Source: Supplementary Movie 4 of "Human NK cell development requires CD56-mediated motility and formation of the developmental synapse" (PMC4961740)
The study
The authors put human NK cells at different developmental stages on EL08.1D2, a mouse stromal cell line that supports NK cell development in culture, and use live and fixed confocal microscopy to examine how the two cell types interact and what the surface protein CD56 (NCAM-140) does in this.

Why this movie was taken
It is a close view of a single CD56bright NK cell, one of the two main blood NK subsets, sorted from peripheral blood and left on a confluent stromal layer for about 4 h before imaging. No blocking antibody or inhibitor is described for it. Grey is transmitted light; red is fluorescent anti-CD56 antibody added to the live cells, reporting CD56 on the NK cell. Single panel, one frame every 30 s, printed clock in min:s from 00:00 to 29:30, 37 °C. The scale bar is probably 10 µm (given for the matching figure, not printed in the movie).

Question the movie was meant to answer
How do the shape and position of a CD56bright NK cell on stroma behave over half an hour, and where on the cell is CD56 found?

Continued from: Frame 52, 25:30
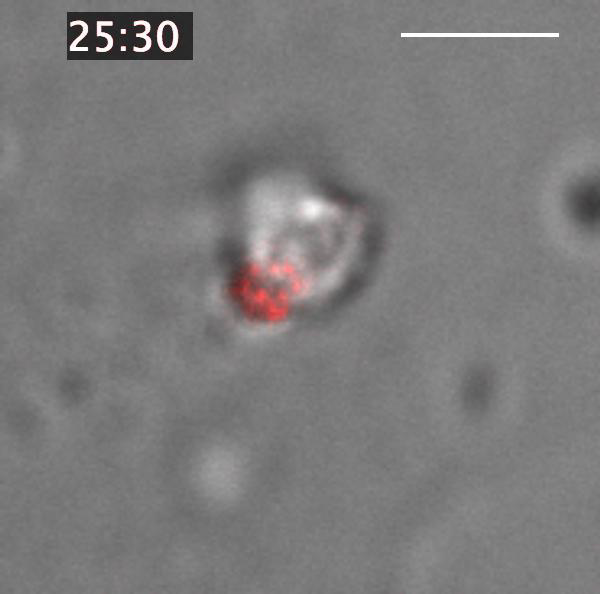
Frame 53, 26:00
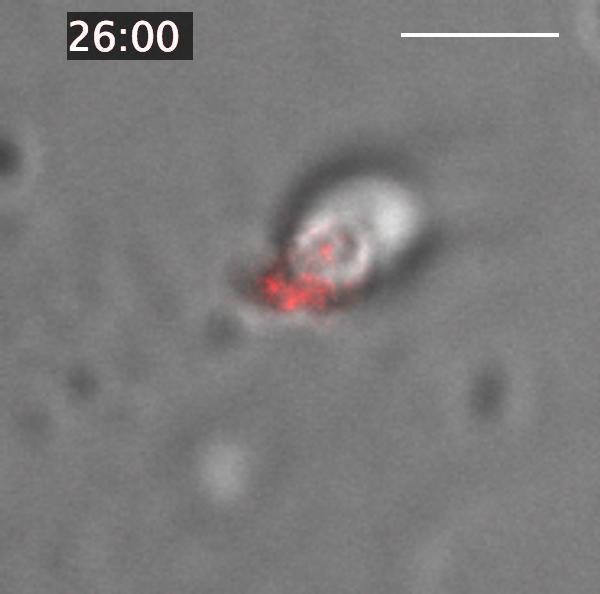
The NK cell stops flipping and stays short, with its raised body leaning out from a rear that still holds. Allowing for the small field shift, the body moves about 3 µm farther along nearly the same heading, turning only 10–15° after the 125° swing before. The CD56-rich mass moves only about 1 µm. The body lengthens into an oval, but no front process is visible. It is bright and blurred, so it is probably still lifted, and a thin protrusion could be missed.

The CD56 ball flattens into a band roughly 5 µm long across the base of the body, while a dim, CD56-poor tip remains where the rear edge was. Receptor-bearing membrane probably shifted toward the body without the tip letting go, as at 13:30, though defocus could dim the tip. A separate CD56 punctum lies within a rounded, faintly CD56-rimmed region of the body. It could be a surface cluster on a membrane fold or an endocytic vesicle; this optical section cannot tell.

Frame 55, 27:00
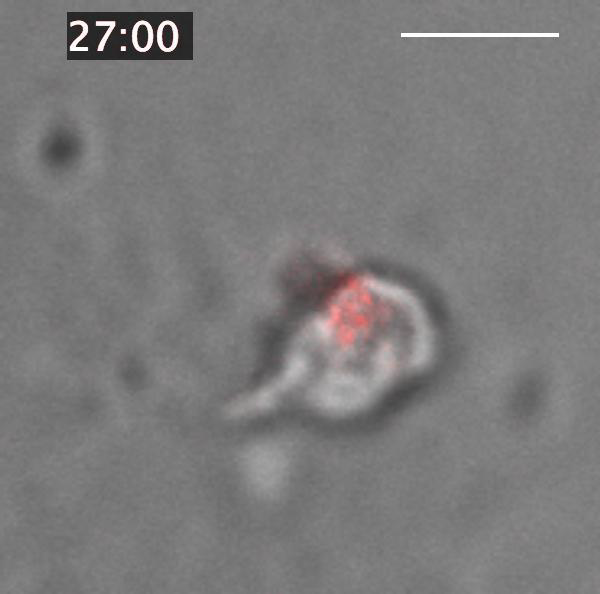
The NK cell's pause at 26:00 is brief: it flips again, stretches, then partly withdraws, all from the same foothold. By 26:30 the body has swung roughly 105–115° around the rear and tapers toward a slender process ending about 18 µm from the stalk tip, so a new actin-driven front probably pulled it round. By 27:00 that process is gone, and the body has turned back about 40° and drawn in from roughly 9 to 6 µm from the tip, again as expected when a front loses grip. Allowing for the field shift, the tip stays within about 1–2 µm. A new process, about 5 µm long, points some 90° from the old one. It could be a fresh front, or a strand still attached where the body's flank lay 30 s earlier.

CD56 spreads along the broad stalk and onto the body during the stretch, then gathers into a punctate patch at the rear of the body. The blurred tip again looks CD56-poor while holding its place. Tethering may therefore not need the densest CD56 at the tip, but the stroma is also out of focus, so CD56 at that depth could be under-recorded.

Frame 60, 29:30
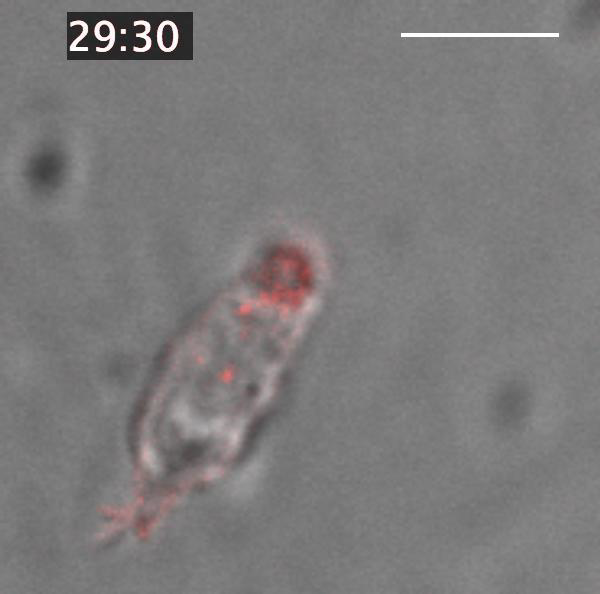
The NK cell ends the movie as it began: searching with its front, attached at its rear. By 27:30 the body has swung about 120° around the foothold, then drifts further until 28:30, when it flattens into a crescent with a broad, faintly CD56-positive fan curving back toward a new direction. The body then turns that way by 55–60°, led by a slender CD56-lined process, and about 25° more by 29:30. Because the fan points ahead of the turn, active pulling by an actin-driven front is likelier than passive swinging here. The cell finishes about 24 µm long with a branched front, while its rear stays within roughly 3 µm relative to stromal landmarks.

CD56 at the rear falls to about a third of its signal at 28:30, when the knob is blurred, and returns within 30 s. Loss and replacement of receptor that fast is unlikely, so the knob probably dipped out of the focal plane; dimness at a blurred tip is therefore weak evidence that CD56 is absent. By 29:00 CD56 forms a 4 µm ball capping the uropod, with no CD56-poor tip distinguishable. Thin CD56 still outlines body and front, and scattered puncta could be vesicles or surface clusters. CD56 thus marks the tethered uropod, but whether it provides the grip remains untested here.

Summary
A CD56bright NK cell polarises on stroma with an actin-driven front and a narrow, CD56-rich rear that looks like a uropod, where CD56 has also been reported in other migrating NK cells [PMC7358009]. In ordinary lymphocyte crawling the rear detaches and follows; here it stays attached while the front searches. From 00:00 to 05:00 the body pivots repeatedly around this foothold, extending and losing fans and slender processes. At 05:30 it draws back to the rear, re-extending by 06:30. Wide sweeps follow until 13:30, when the stalk bends. The cell stretches at 16:30, collapses onto its foothold by 17:00, lies beyond it at 17:30 and reverses at 18:00. It rounds up at 23:30, stretches by 24:30, flips through 25:30–27:30, and ends elongated with a branched front at 29:30.

Probably the front repeatedly gains too little grip to release the rear, and actomyosin contraction shortens the stalk; neither force was measured. Between 04:30 and 29:30 the rear shifts only about 3 µm net relative to the stromal granule beside it, while single body moves reach 10–20 µm. The stroma itself is not rigid: other landmarks drift several micrometres relative to that granule.

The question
The movie answers clearly for this cell. Its shape changes within 30 s, and its body moves constantly, but it goes almost nowhere because its rear stays near one stromal site. Compare 04:30, 13:30 and 29:30, where the body points in different directions from nearly the same place. Persistence is inferred when the body hides the foothold, as at 17:30 and 23:30.

CD56 is concentrated in the uropod (00:00, 04:30, 13:30, 29:30), with thin signal along the body and front and scattered puncta. The movie does not show whether CD56 provides adhesion or steers movement, and one cell cannot show how common this behaviour is. In a companion movie another CD56bright cell carries a similar rear knob along as it crawls, then lingers.

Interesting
First, dense CD56 may separate from the tether's tip. At 13:30 it sits at the stalk's elbow while a faint arm reaches the foothold, so other receptors may hold the tip. A fainter lobe beyond the dense patch was already visible at 06:00–06:30, when the stroma was sharp. Confidence is low to moderate: the stroma blurs progressively from about 08:00, and at 28:30 the rear CD56 drops to a third for a single frame while the knob is blurred. Volumetric imaging with integrin labels, plus CD56 or integrin blockade, would test this.

Second, CD56 sometimes compacts as the stalk shortens and scatters as it stretches (05:00–06:30, 18:00, 22:00). Contraction may gather receptor-rich membrane. Over the whole movie the link is loose: compact patches also occur on extended stalks, defocus varies, and antibody could promote clustering. Compare a general membrane dye, monovalent Fab labelling and myosin II inhibition.

Third, a second NK cell crawls away with a trailing CD56-rich knob (06:00–09:30), so rear CD56 accompanies both tethered and mobile states. The first cell's stromal site or adhesion state may differ; on this stroma, blocking CXCR4 makes NK cells move faster and arrest less [PMC13564093], so chemokine-supported adhesion is one candidate. The contrast is clear, its cause unknown. Tracking many cells with labelled stroma, and watching whether successive cells stop at the same sites, would help.

